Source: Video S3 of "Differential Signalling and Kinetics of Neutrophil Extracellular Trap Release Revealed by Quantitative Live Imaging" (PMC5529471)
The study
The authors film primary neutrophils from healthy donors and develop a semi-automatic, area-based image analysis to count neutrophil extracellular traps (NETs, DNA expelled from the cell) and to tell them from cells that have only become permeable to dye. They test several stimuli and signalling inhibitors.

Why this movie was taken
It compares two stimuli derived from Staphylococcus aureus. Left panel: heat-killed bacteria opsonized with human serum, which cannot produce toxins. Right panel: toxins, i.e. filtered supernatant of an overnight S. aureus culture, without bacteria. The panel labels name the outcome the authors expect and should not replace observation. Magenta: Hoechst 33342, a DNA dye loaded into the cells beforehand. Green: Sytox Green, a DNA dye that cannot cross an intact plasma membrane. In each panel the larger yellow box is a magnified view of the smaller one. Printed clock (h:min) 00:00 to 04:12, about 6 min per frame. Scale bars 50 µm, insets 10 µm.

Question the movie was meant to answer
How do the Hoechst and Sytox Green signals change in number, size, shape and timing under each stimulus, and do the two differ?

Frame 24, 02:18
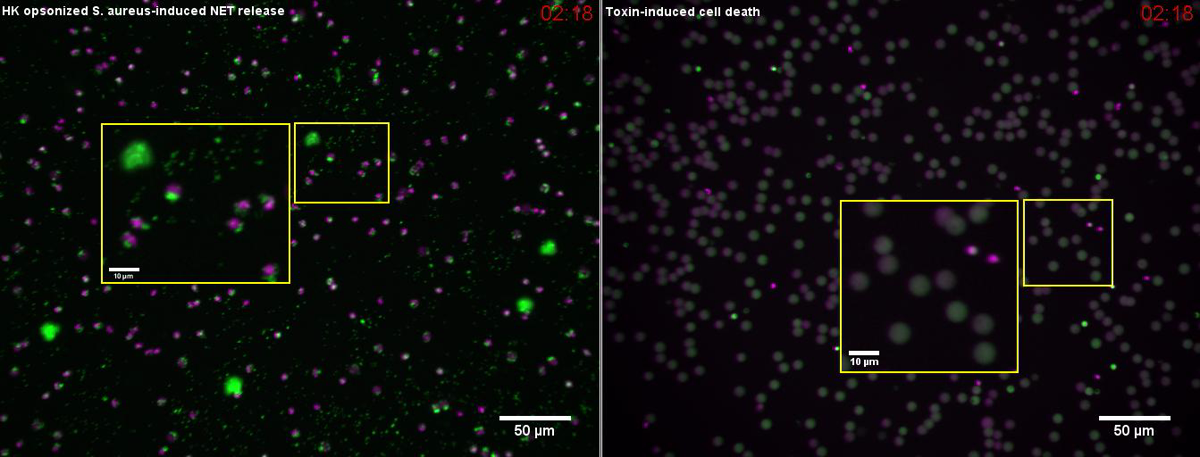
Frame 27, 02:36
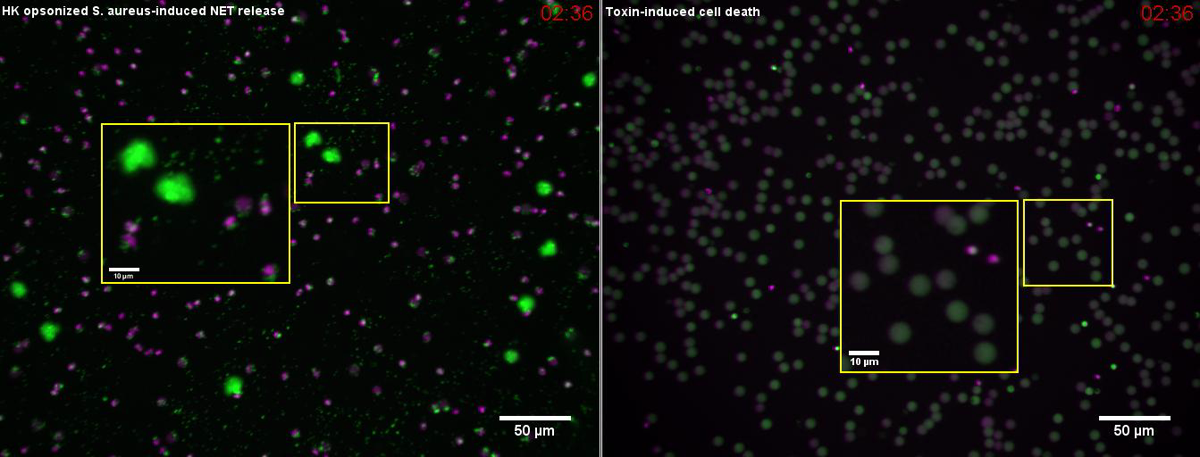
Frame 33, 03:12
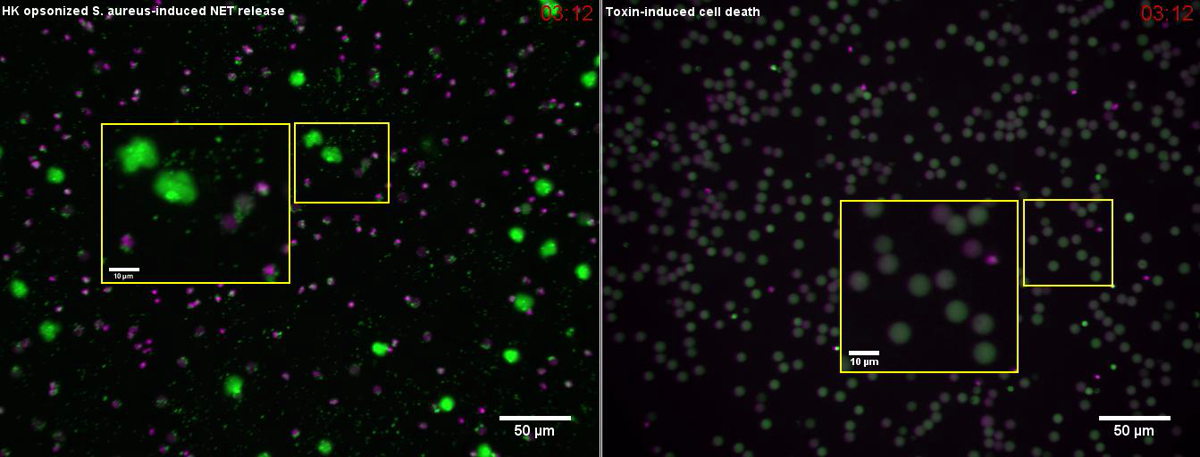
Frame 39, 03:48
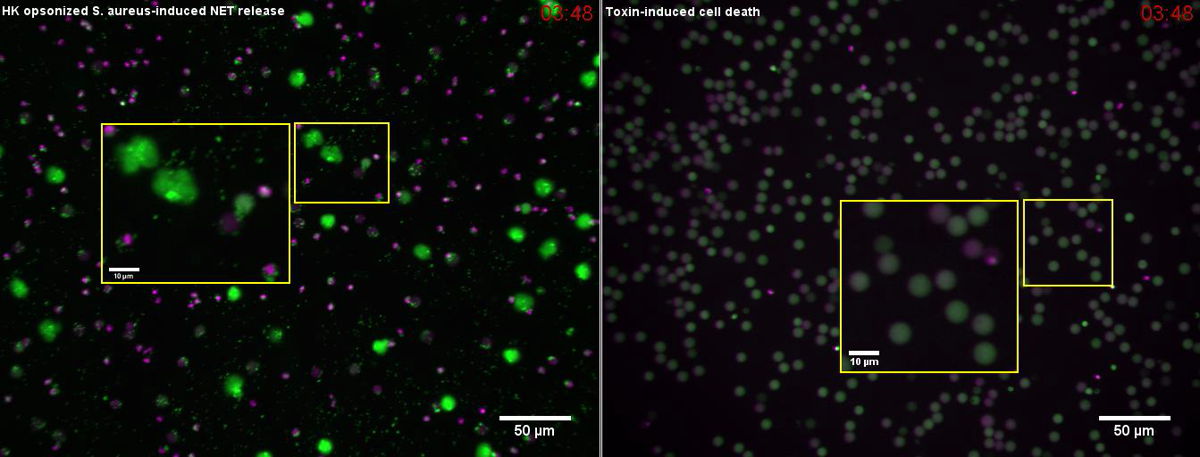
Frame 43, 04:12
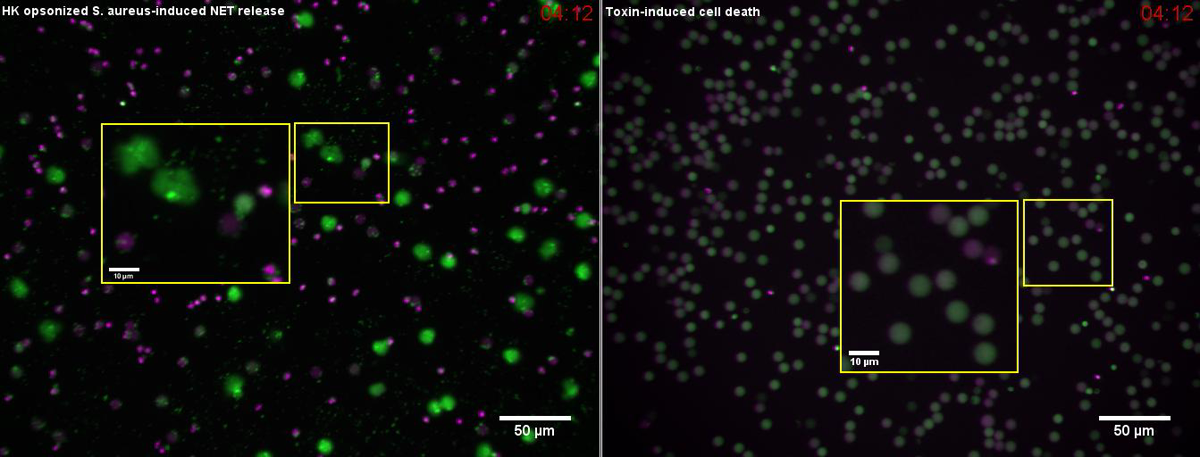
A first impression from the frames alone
Touching neutrophils loosen their nuclei but stall: one leaks slowly, the other keeps excluding Sytox. The third nucleus swells to about 5-6 µm by 02:36, gains Sytox gradually and never becomes a large patch. Its neighbour dulls by about 03:06 and still shows almost no Sytox at 04:12, over an hour later. Most conversions elsewhere fill within one or two frames. Inference: chromatin loosening and membrane rupture can uncouple, giving either a long membrane-intact stage or an abortive NET. The first cell ends looking like a toxin disc although the stimulus makes no toxin, so final area and dye alone could misclassify it.

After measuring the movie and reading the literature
Swollen neutrophil nuclei wait before DNA release
Two touching neutrophils given killed bacteria swelled their nuclei without bursting: one slowly took up dye over about an hour, while the other kept dye out for over an hour, a wait that at least three other cells in the same film went through before releasing their DNA.

First, what could not be tested: no membrane, lamin or citrullinated-histone label exists in this movie, and it stops at 04:12. Whether B's membrane was intact, how A leaked, and whether either belonged to the NET pathway are inferences.

The observation holds. Cell A's nucleus loosens from frame 25 with total Hoechst roughly conserved; Sytox stays low for about 30 min and then climbs almost linearly over frames 31-40 while the disc stays about 35 µm². Cell B loosens between frames 30 and 32 and remains Sytox-poor for 66-72 min, to the end. A stable condensed neighbour argues against focus.

The interpretation divides. B is not shown to have stalled. Three cells in the same panel stayed swollen and Sytox-poor for about 80, 80 and 144 min and then became NETs. Across 25 NETs, waits of at least 72 min occurred in 7, 4 or 0 depending on threshold; at the strictest one the longest was 66 min and B's own was about 54-60. Against this, median waits were shorter (36, 18, 6 min), and of 11 swollen cells followed from frame 31 only 2 were NETs by the end while 7 still waited. B is most likely a long but ordinary wait. Neubert and colleagues described this stage with PMA, and the source's S2 legend describes it in words.

A is less ordinary. It gained at most 12 grey levels per frame, against 75-145 in eight NETs. A scan of 133 green objects left one other bright slow disc, at (207,525), so the heat-killed count is 2 cells in one field. In the PMA movie, also without toxin, 49 discs rose in a median 80 min and 37 NETs in 10 min. A slow Sytox disc thus does not require added toxin. A filled faster than typical toxin discs (42 against a median 114 min), so "looks like a toxin disc" holds for shape, not rate.

This sits awkwardly with the source's sentence that not a single neutrophil became Sytox-positive without NETs under killed bacteria, though Fig 2C shows a small nonzero class. The area gate is no clean arbiter: on the compressed movie both slow discs, merged with adjoining signal, end above 68 µm² and would score as NETs, opposite to the misclassification the reader feared.

What is left is modest: a known intermediate, plus a slow-filling outcome counted in 2 cells here and 49 with PMA, cause unknown. Membrane and citrullinated-histone labels with longer filming would decide.

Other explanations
B abortive or stalled: about 15%; for, no Sytox over 66-72 min and being longer than the median wait; against, 3 named cells waited longer and released.
B or A is focus or bleaching: under 5%; conserved Hoechst sum and stable neighbour.
A's green is bacteria or a neighbour's DNA: about 5%; the uniform green disc matches its Hoechst disc, though a bacterial clump adjoins it.
A is another lytic death, not a NET variant: about 20%, untestable here. Against a distinct order: in PMA the dull stage before green was equally short in discs and NETs (median 10 min each), so that wait does not separate the two outcomes.
Contact as cause: unsupported; A and B swelled about 36 min apart, and other swollen cells are not paired.

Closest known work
PMC6138659 (Neubert 2018, opened) is nearest: PMA neutrophils swell chromatin inside the cell (start 56, maximum 82, rupture 116 min; 139 cells), with variable rupture delay, longer in larger cells. This covers B. Not in the passages read: a slow Sytox disc outcome.
PMC5423591 (opened): ionomycin makes membranes porous first and DNA leaks slowly; PMA swells nuclei first; dead bacteria gave no NETs.
PMC5529471 (source, opened).
PMC7132277 could not be opened; nothing is drawn from it.
Left as new: the fill kinetics of 2 slow discs with heat-killed bacteria and 49 with PMA, and the mismatch with the source's sentence.

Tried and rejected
Counts of dull cells (42 of 62 Sytox-poor at frame 43) are inflated by bacteria-laden cells and not used. Forward fates lose cells ("other" 4 of 13 at frame 28, where 4 became NETs, 3 waited, 2 were scored discs); one of those 2, (391,376), is a NET just opening, so no conversion rate is given. Wait time depends strongly on threshold and is given at all three.
Misclassification: a Li threshold on the compressed movie puts A, joined to its bacterial clump, at 53->64 µm² and past 68 at frames 40 and 43 (68.4, 70.4); (207,525) is 77-95 µm² throughout, merged with what adjoins it. So by area both could be called NETs at the end, opposite to the reader's worry and partly reconciling the paper's sentence with its own gate. The 35-68 bin holds 17-19 objects, mostly bacteria-laden cells. This is not the original data.
A against toxin discs: median 20-80% rise 114 min in 133 toxin discs versus 42 min in A, so A fills faster than a typical toxin disc; brightness is not compared because panel scaling may differ.

